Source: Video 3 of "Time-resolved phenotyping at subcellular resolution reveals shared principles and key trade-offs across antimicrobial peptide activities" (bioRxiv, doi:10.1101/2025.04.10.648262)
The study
The authors add natural antimicrobial peptides or synthetic mimics to growing E. coli and follow growth, membrane integrity and cell contents in single cells by time-lapse widefield microscopy.

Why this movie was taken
It is the single-cell example for the peptide cecropin A (CecA, 2X MIC). One surface-immobilized cell of strain CJW7753 is filmed in a microwell at 37°C. Top row: phase contrast; RplA-GFP (ribosomes); HupA-mCherry (DNA); mTagBFP2 (free cytoplasmic protein, used to assess envelope integrity). Yellow line: cell outline. Colour bars give intensity. Bottom row, plotted as the movie runs: cell length; SCF (pixel correlation of ribosome and DNA signals; negative means separate, positive means mixed); NC ratio (DNA signal length divided by cell length); mean mTagBFP2 signal. One frame per min, clock in h:min, 00:00 to 00:39. The paper gives CecA addition at 19 min; the red dashed line in the plots probably marks it. The grey dotted line and scale bar length are not explained.

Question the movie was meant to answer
Do cell size, the distribution of ribosomes and DNA, and the cytoplasmic protein signal change after CecA is added, and if so, when and how?

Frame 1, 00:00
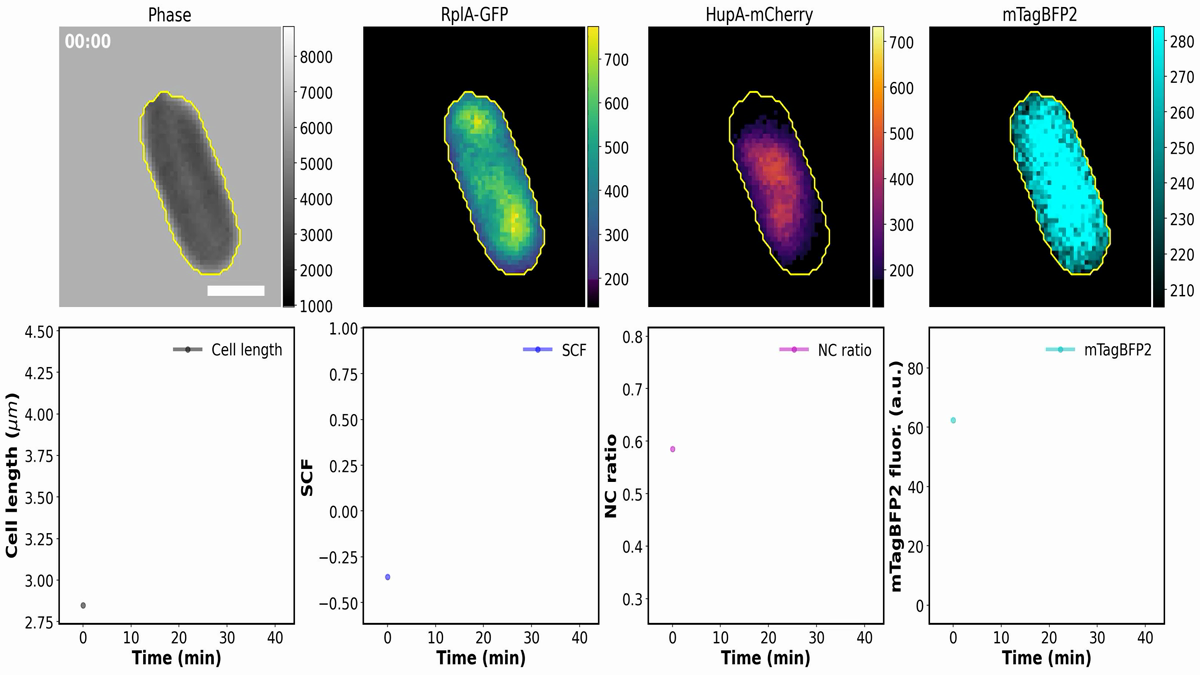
This E. coli cell is an envelope of outer membrane, thin peptidoglycan wall and inner membrane around a crowded cytoplasm with no internal membranes. Its order depends on activity: in growing E. coli, ribosomes loaded on mRNA form polysomes too bulky to enter the compacted DNA mesh, so they collect at the poles and between nucleoids, while free subunits can penetrate it. Cecropin A, a cationic amphipathic peptide, is known from other work to bind anionic lipopolysaccharide and phospholipids and to permeabilize membranes. The experiment asks whether it stops growth, disturbs this internal order or makes the cell leak, and in what order.

Nineteen minutes before the peptide, the cell looks intact and organized. HupA-mCherry shows a central nucleoid with two lobes, probably a chromosome being replicated and segregated, spanning about 0.58 of the 2.85 µm cell and leaving the poles DNA-poor. RplA-GFP peaks in those polar regions and is weaker over the DNA; the SCF of about −0.36 confirms the separation, which suggests active translation. The mTagBFP2 protein fills the whole cytoplasm, including the nucleoid region (mean about 62), as expected for a small free protein behind a sealed envelope. Growth cannot be judged from one time point.

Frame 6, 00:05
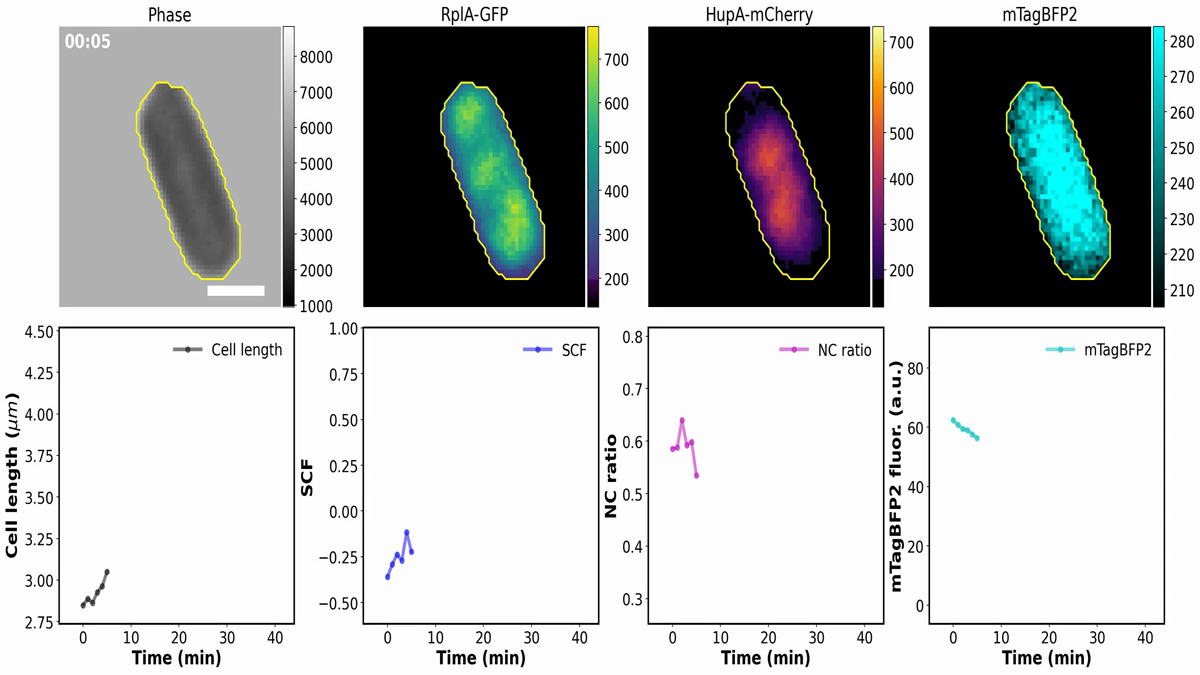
The untreated cell is growing: it lengthens from 2.85 to about 3.05 µm in five minutes, roughly 7%, a pace that would double it in about 50 min if sustained. New wall and membrane are therefore being added, although so small a gain gives only a rough rate.

The nucleoid is only beginning to divide. Its two HupA-mCherry maxima blur into one at 00:01–00:02 and are resolved again from 00:03, so the lobes are still close and shallow. At the same time a third, weak RplA-GFP concentration appears near their junction and stays to 00:05. Polysomes are probably gathering where segregating chromosomes leave space, which in other work is thought to help push nucleoids apart (PMC12187137). SCF rises to about −0.12 at 00:04 and is −0.22 at 00:05; it stays negative, so ribosomes and DNA remain partly separated. The early rise fits ribosomes accumulating over DNA that has not yet cleared the middle. The NC ratio fluctuates (0.53–0.64) without a clear trend.

Mean mTagBFP2 falls steadily by about 10%, to 56. Without peptide and with growth continuing, photobleaching and dilution are likelier than leakage, making this gentle slope the baseline against which later loss must be judged.

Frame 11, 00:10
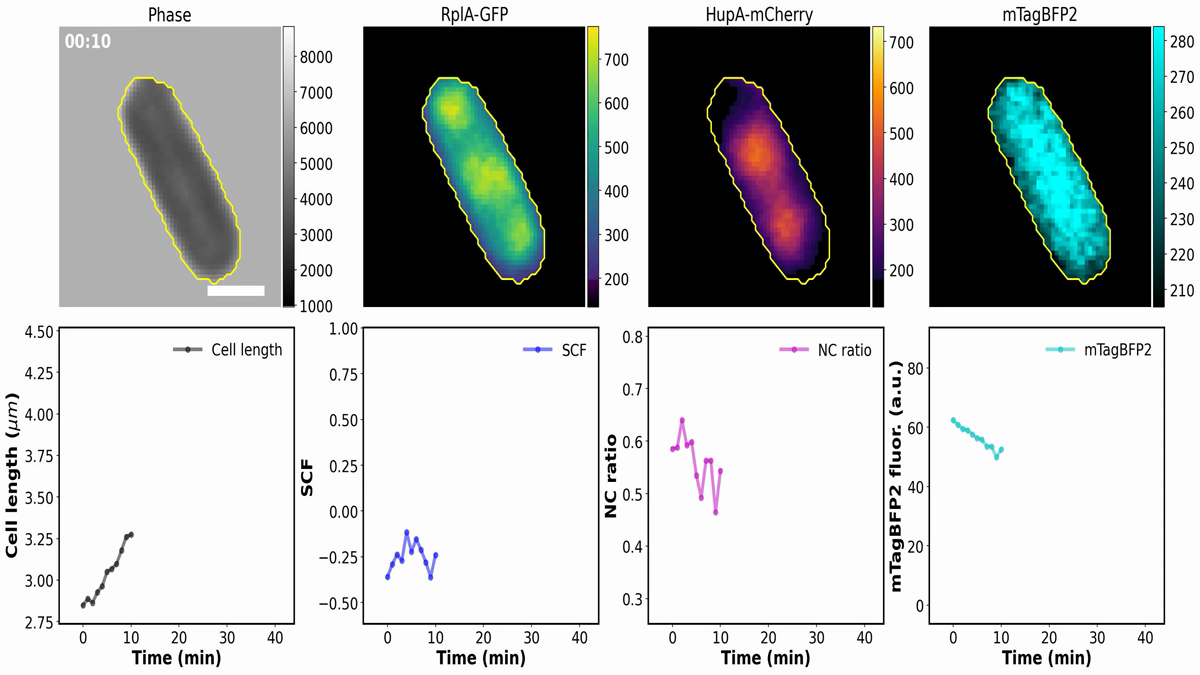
The untreated cell keeps growing and appears to be segregating its chromosome. It reaches about 3.27 µm, and a 15% gain over ten minutes now supports the doubling time of about 50 min. The two HupA-mCherry maxima end roughly a third farther apart, more than the 7% elongation in this interval would give by stretching alone. DNA signal still bridges them, so segregation is incomplete.

RplA-GFP persists between the lobes and is broad and bright by 00:10, although its strength varies from minute to minute. This fits polysomes occupying the space the DNA vacates, but does not show whether they push the lobes apart or simply fill the gap. SCF dips to −0.36 and returns to about −0.24, so the earlier upward drift was fluctuation, not progressive mixing. The NC ratio is noisy and somewhat lower (0.47–0.56), possibly because the cell lengthens faster than its detected DNA.

Mean mTagBFP2 continues its shallow decline to about 52, with no abrupt loss to suggest leakage.

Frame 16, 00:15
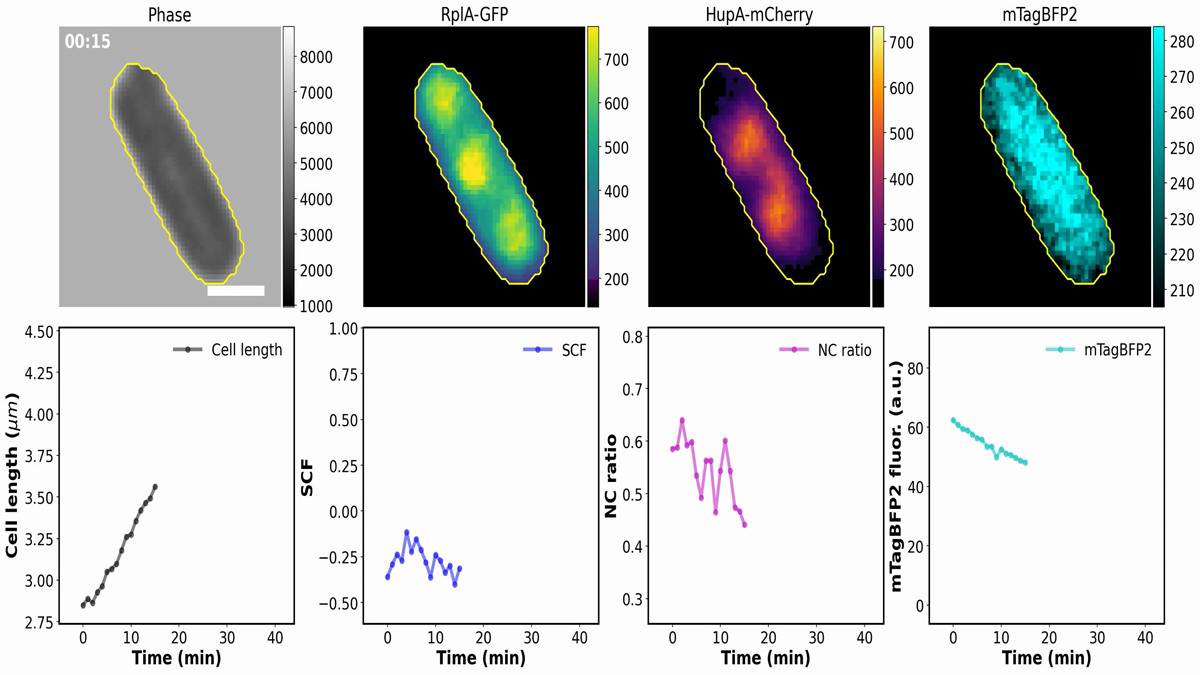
The cell is still growing without peptide, and its translation machinery and DNA are sorting more clearly into separate zones. It reaches about 3.56 µm, 25% above its starting length, which refines the doubling time to roughly 45–50 min.

From 00:12 the broad mid-cell RplA-GFP signal becomes a compact focus and persists, giving three ribosome-rich regions, two near the poles and one between the DNA lobes. The focus sits slightly to one side, while the DNA bridge bows toward the other, suggesting that polysomes and DNA exclude each other there. SCF supports this by settling at about −0.3 to −0.4. The two DNA maxima, however, come no farther apart although the cell lengthens by about 9%. Segregation has paused, with DNA still bridging the lobes, so sharper ribosome sorting does not at once translate into DNA movement. No clear constriction has formed.

The NC ratio falls from 0.60 to 0.44, a detected DNA length of about 2.0 shrinking to 1.6 µm. The lobes neither draw together nor brighten to match, and swings of about 0.1 between neighbouring minutes are common, so noisy boundary detection is likelier than compaction. Mean mTagBFP2 eases to about 48 along its baseline, with no sign of leakage.

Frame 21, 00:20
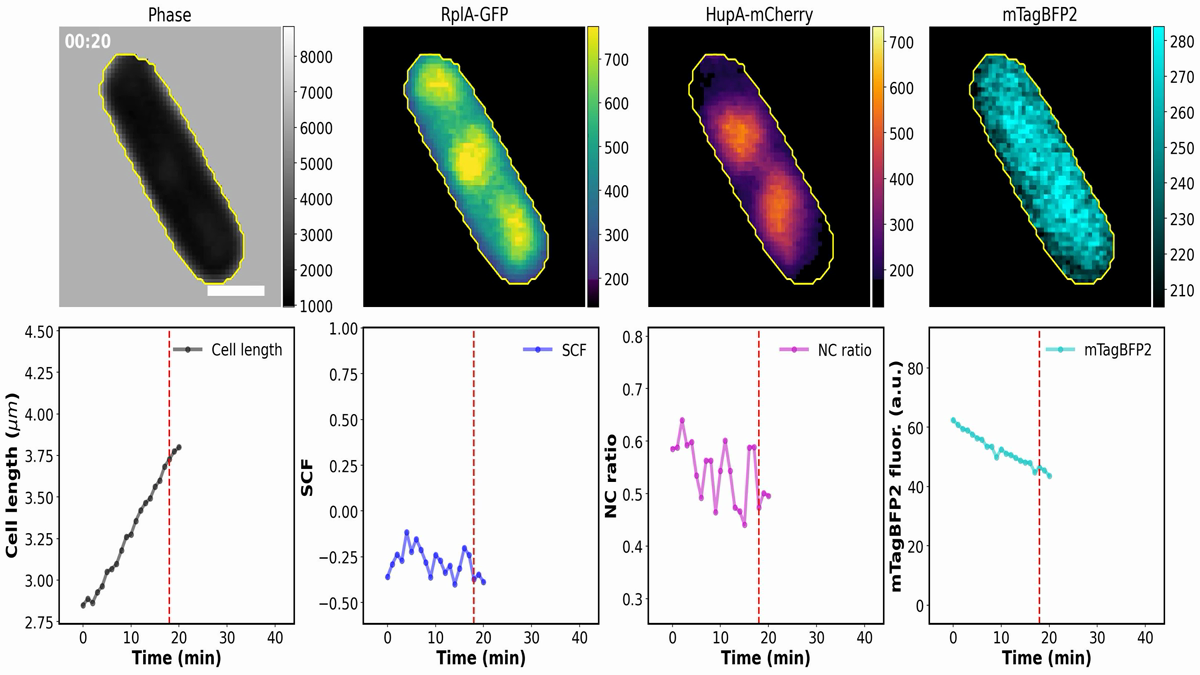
At or within a minute or so of cecropin A's arrival, the cell is still growing and its interior is still in order. It lengthens from 3.56 to 3.80 µm; the last steps, about 0.05 and 0.03 µm, lie within earlier scatter, so growth arrest cannot be called. The three RplA-GFP concentrations persist, the DNA lobes look more distinct by 00:20, and SCF ends near −0.38, so polysomes and DNA remain separate. Mean mTagBFP2 eases to about 44 on its old slope, so the inner membrane shows no detectable protein leak, though smaller solutes could already be passing.

The one abrupt change is that the cell roughly halves in phase brightness between 00:19 and 00:20. With its size and fluorescence steady, sudden cytoplasmic densification is unlikely; liquid added to the microwell probably altered the phase optics. A cell filmed the same way in the study's Video 4 darkens equally at its own addition and goes on growing.

The NC ratio jumps to 0.59 within one minute at 00:16 and is back near 0.50 at the end, so it is too noisy to report a small change in the nucleoid.

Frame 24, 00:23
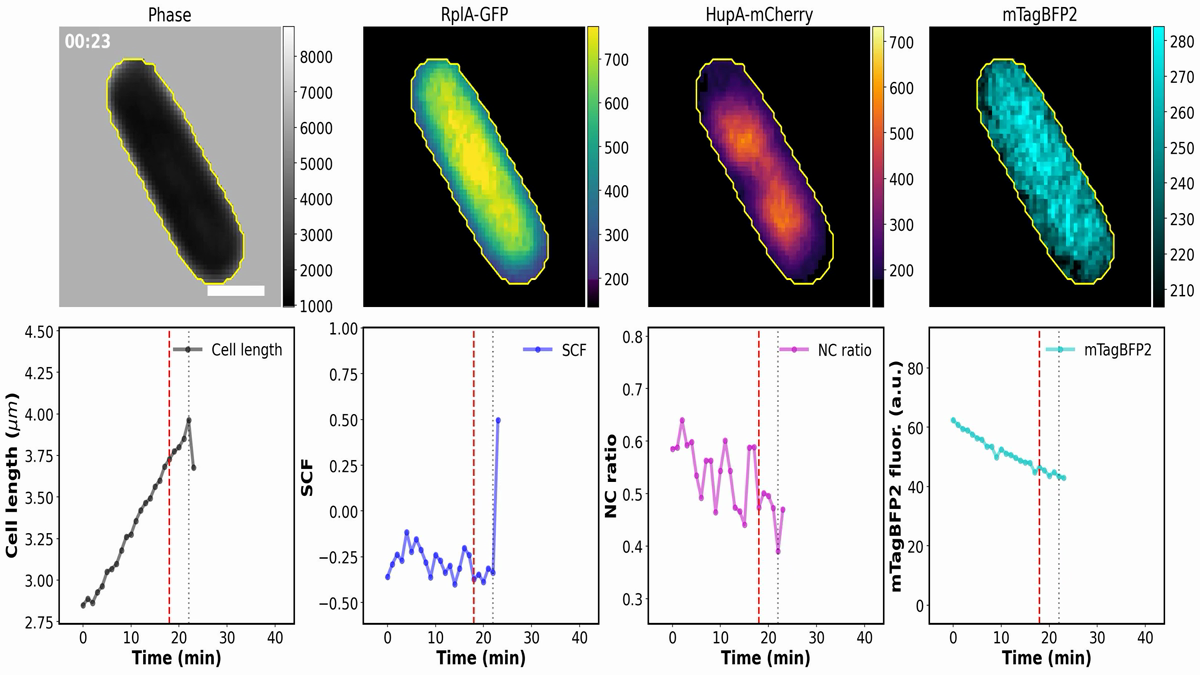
About four minutes after cecropin A was added, the cell abruptly stops growing and loses its internal order, yet keeps its cytoplasmic protein. Until 00:22 it elongates to 3.96 µm, its ribosome foci stay distinct and its DNA lobes move slightly farther apart, so growth and segregation run on under peptide. Within the next minute it shortens to 3.68 µm without narrowing, the RplA-GFP foci dissolve into a continuous axial band and SCF leaps from about −0.33 to +0.50. The two HupA-mCherry lobes keep their places, but DNA fills more of the gap between them.

Ribosomes and DNA therefore now overlap. Shrinkage suggests lost envelope tension or turgor. In another cecropin A-treated cell of this study (Video 1), the same sudden shortening comes with loss of a periplasmic protein and one minute before loss of the cytoplasmic one. The outer membrane, which helps bear turgor (PMC10469335), may thus be failing here while the inner one leaks only small solutes. Altered ions or ATP loss could quickly disassemble polysomes or loosen the nucleoid. Stopped transcription alone is too slow: after rifampicin, polysome loss took over 6 min to show (PMC12187137).

Mean mTagBFP2 stays near 43, so gross rupture did not cause the mixing, although a loss of a few percent could hide in the shrinkage. NC ratio (0.39, then 0.47) is too noisy to establish compaction.

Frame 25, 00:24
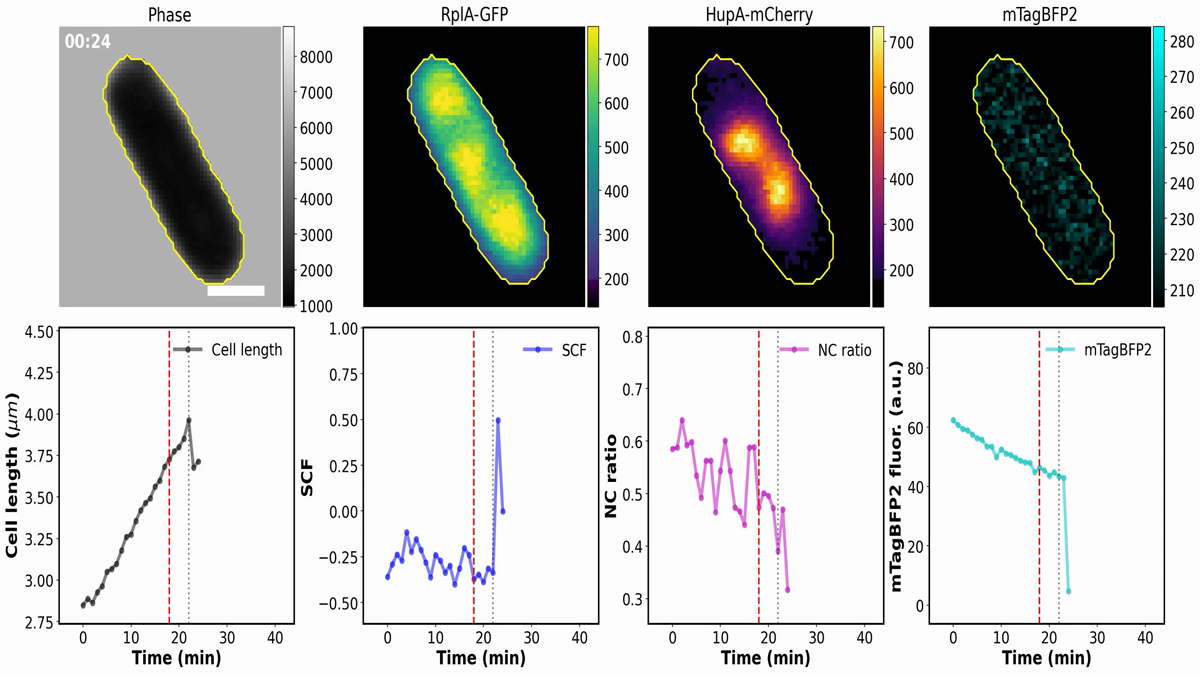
Within a minute of ribosomes and DNA mixing, the envelope fails as a barrier to proteins: mean mTagBFP2 collapses from about 43 to 5, throughout the cell. Neither the earlier slope nor the nearly unchanged cell volume can explain this, and mTagBFP2 is known to resist pH change (PMC3234270), so quenching is unlikely. The protein has probably escaped, which requires openings in both the inner and the outer membrane. Growth arrest and mixing came first, with bulk protein loss following.

The cell is not emptied, however. It stays phase-dark at about 3.7 µm and keeps strong RplA-GFP, as expected if the breaches pass a 27 kDa protein but not ribosomal particles or DNA.

The nucleoid now compacts. Its lobes brighten and move more than a quarter closer while the cell's total HupA-mCherry hardly changes, so the same material is packed into less space; the NC ratio drops to 0.32, below all earlier noise. Altered ions, or cationic peptide entering and binding DNA, could be responsible. RplA-GFP re-forms polar and mid-cell concentrations and SCF falls to about 0. This partial demixing probably reflects exclusion from denser DNA rather than renewed translation, which makes the 00:23 mixing a transient state.

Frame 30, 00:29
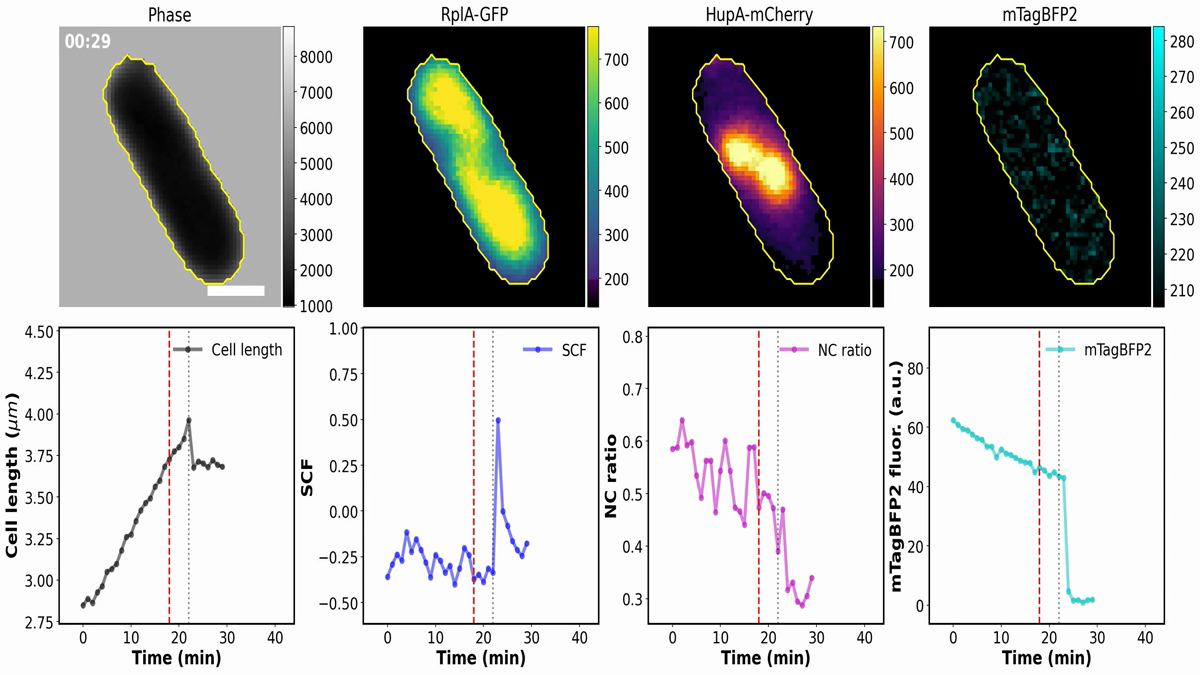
The permeabilized cell settles into a non-growing, leaky state while its DNA lobes draw together and its ribosomes are displaced toward the poles. Mean mTagBFP2 falls from about 5 to 1–2 by 00:25 and stays there, so most of the remaining free protein drained within a minute; nothing indicates that the membrane reseals. Length stays close to 3.7 µm, with neither regrowth nor collapse; the peptidoglycan wall probably maintains the shape.

The two HupA-mCherry lobes come roughly 40% closer and begin merging at mid-cell. The NC ratio stays near 0.3, its late rise to 0.34 being within noise, so the DNA was already short along the cell by 00:24–00:25. A faint HupA-mCherry signal also appears at one pole that was dark before; some HU may have been released from the DNA, as has been suggested when cationic peptide competes for it (PMC6338858), but this is a guess.

RplA-GFP thins at mid-cell to a narrow bridge, so the mid-cell concentration at 00:24 was short-lived. SCF falls to about −0.2, a separation resembling the untreated one but built differently: ribosomal particles are probably excluded passively from dense DNA. Total RplA-GFP and HupA-mCherry signals both rise a little. New synthesis is unlikely in a cell this leaky; late maturation of the tags or altered fluorophore conditions could explain it.

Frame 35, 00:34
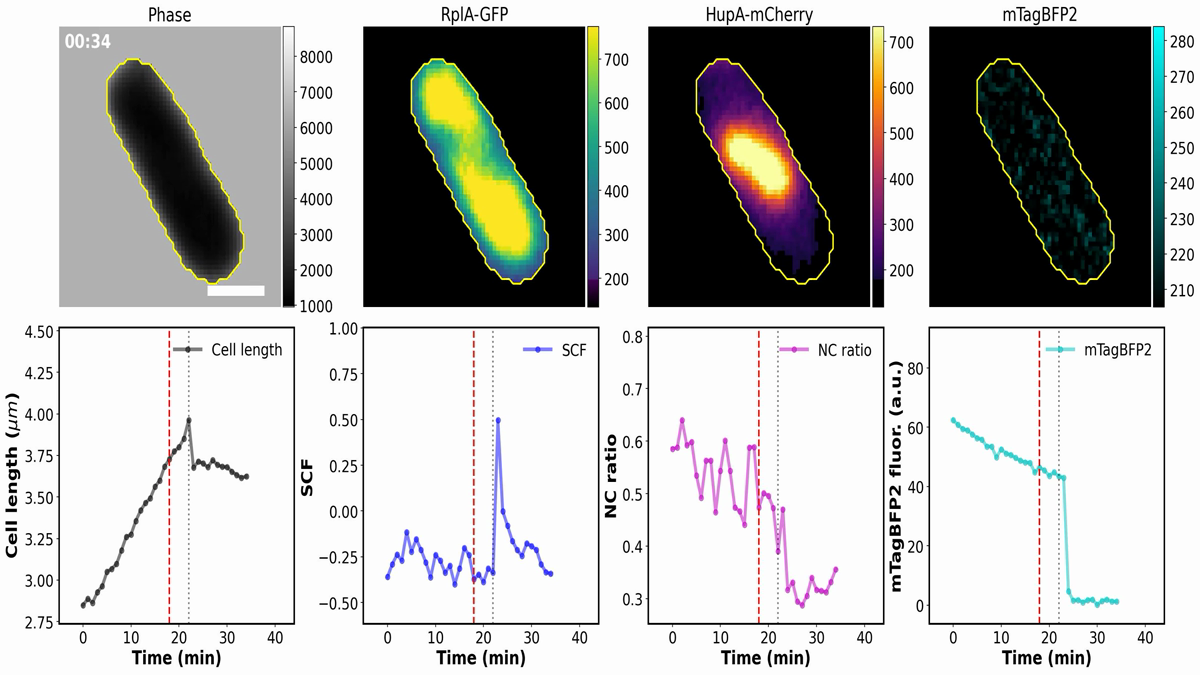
The permeabilized cell is still rearranging slowly: its two DNA masses appear to merge into one, and ribosomes separate from them more strongly. The notch between the HupA-mCherry lobes fades from 00:32, leaving a single mid-cell bean or oval by 00:34, although display saturation could hide two remaining cores. Lobes that were separating during growth have thus come back together. In cells whose polysome production is stopped with rifampicin, sister nucleoids also rejoin, but over about an hour (PMC12187137). Here it takes some ten minutes, so loss of the polysomes between them is probably not the whole cause and condensation of the DNA, by ions or bound peptide, is likely to draw them in. Axial compaction has stopped, however: the NC ratio bottomed near 0.29 at 00:27 and is now about 0.35, a small rise that the growing HupA-mCherry signal could exaggerate.

RplA-GFP intensifies on both sides of the DNA, and SCF falls from −0.18 to about −0.34, its pre-peptide value. SCF alone therefore cannot distinguish active translation from this passive sorting.

Length slips from 3.68 to 3.62 µm, part of a slow decline since about 00:27; residual wall relaxation is possible. Mean mTagBFP2 stays near 1, so there is no sign of recovery.

